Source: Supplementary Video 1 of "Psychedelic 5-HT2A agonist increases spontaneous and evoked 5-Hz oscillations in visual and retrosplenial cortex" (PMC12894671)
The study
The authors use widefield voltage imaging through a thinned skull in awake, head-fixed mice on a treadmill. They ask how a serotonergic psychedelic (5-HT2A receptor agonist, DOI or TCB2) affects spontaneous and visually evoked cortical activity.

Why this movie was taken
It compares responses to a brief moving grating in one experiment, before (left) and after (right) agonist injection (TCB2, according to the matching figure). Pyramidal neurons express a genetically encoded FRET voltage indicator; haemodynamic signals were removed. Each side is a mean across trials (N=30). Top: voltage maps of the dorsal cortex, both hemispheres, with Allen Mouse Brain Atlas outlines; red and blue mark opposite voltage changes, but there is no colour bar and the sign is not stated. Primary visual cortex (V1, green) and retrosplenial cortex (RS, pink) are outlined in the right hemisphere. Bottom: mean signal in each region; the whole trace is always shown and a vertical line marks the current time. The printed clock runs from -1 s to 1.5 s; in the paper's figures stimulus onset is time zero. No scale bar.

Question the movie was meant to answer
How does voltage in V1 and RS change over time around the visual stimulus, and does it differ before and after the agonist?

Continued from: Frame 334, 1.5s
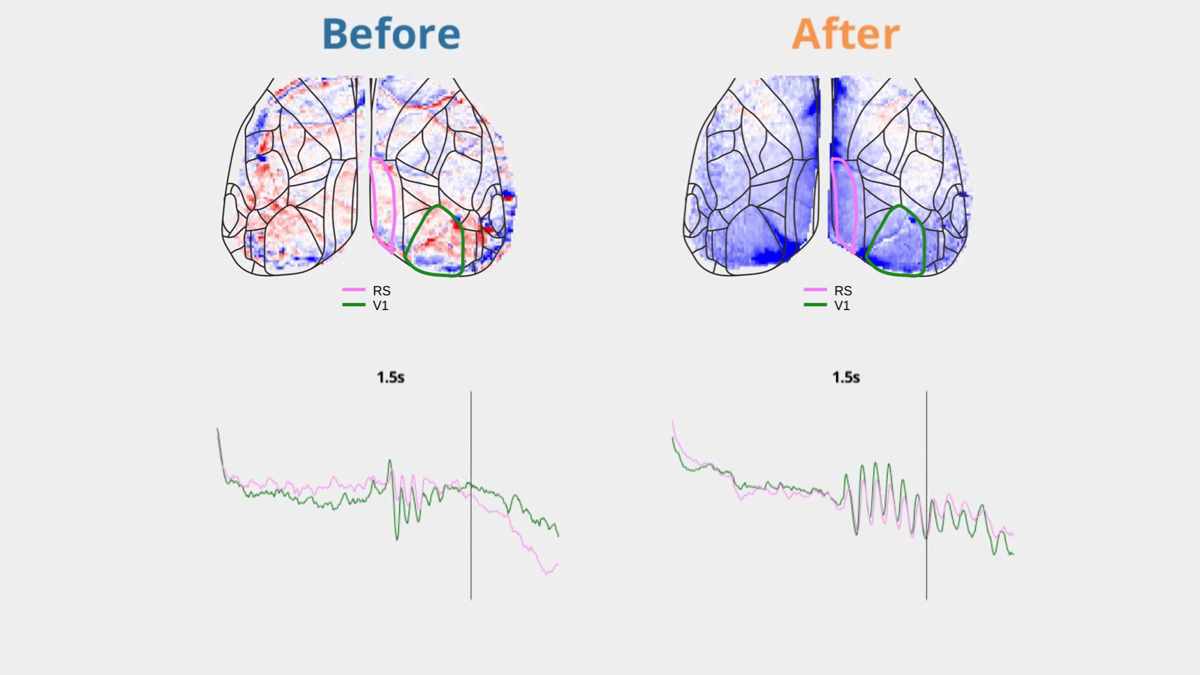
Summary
Visual signals reach V1 through retina and thalamus, and V1 exchanges activity with retrosplenial cortex (RS), directly and through other areas. The indicator reports pooled pyramidal-cell voltage; taking the early V1 deflection as depolarisation is an inference.

Before the grating, both regions show only drift, on top of a fixed, patchy V1 offset before the agonist. The grating marker runs from about 0.02 to 0.21 s. V1 responds from 0.03–0.06 s and crests near 0.09 s in both conditions. Before the agonist, V1 reverses by 0.15 s, reaches a trough near 0.21 s, and then rings at roughly 5 cycles per second, strongly until about 0.65 s and faintly to about 1 s. After the agonist, V1 reverses later, at 0.18–0.2 s, then cycles at about 4 per second. Its second peak exceeds its first, and the rhythm continues past 1.5 s, on a sinking baseline. During the ringing RS trails V1 by about 10–15 ms before the agonist and 25 ms after it.

Recurrent cortical or thalamocortical loops probably sustain the rhythm, with 5-HT2A signalling strengthening them.

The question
V1 and RS both oscillate after the grating, and in this experiment the oscillation is slower and much longer after the agonist. The first V1 peak is not clearly enlarged; it climbs about as far from a lower baseline. The movie answers clearly for these averages: at 0.15 s central V1 has reversed before the agonist but not after it, and at 1 s V1 and RS are in a strong trough only after it. The traces show the whole difference, somewhat larger in V1 than RS.

It answers only partly for the drug's effect. This is one experiment without a vehicle comparison, and repeated viewing alone can induce 5-Hz oscillations in mouse V1 (PMC8018737). The average pools trials with and without oscillations, so it cannot separate stronger oscillations from more oscillating trials or better phase alignment. Baseline drift and vessel-like residue limit amplitude comparisons, especially in RS.

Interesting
First, V1's second peak exceeds its first after the agonist, about 0.16 s after the grating ends. The loop may regenerate activity, perhaps through thalamic rebound bursting. I am confident of the pattern, unsure of the mechanism. Single-trial power and phase analysis, thalamic recordings and brief thalamic silencing after the grating would test it.

Second, the period lengthens from about 0.19 to 0.24 s, and the first reversal comes later. Slower inhibition or longer excitation could set this timing. I am fairly confident of the slowing, though only about three strong pre-drug cycles exist. Vehicle and 5-HT2A antagonist controls, matched for pupil size, running and number of grating presentations, with interneuron recordings, would help.

Third, each cycle starts in anterolateral V1 and reaches posteromedial V1 some 20 ms later, then RS, with a similar order in the opposite hemisphere and in both conditions. This could be a travelling wave, as seen for 3–7 Hz rhythms in V1 (PMC12616578), or stepwise relay. Slow visual waves recorded elsewhere began rostral to V1 and flowed back toward it (PMC9376099), so the V1 lead over RS is not a given. I am fairly confident of the order, not of its cause. Phase maps from single trials, and silencing medial higher visual areas, would separate these.

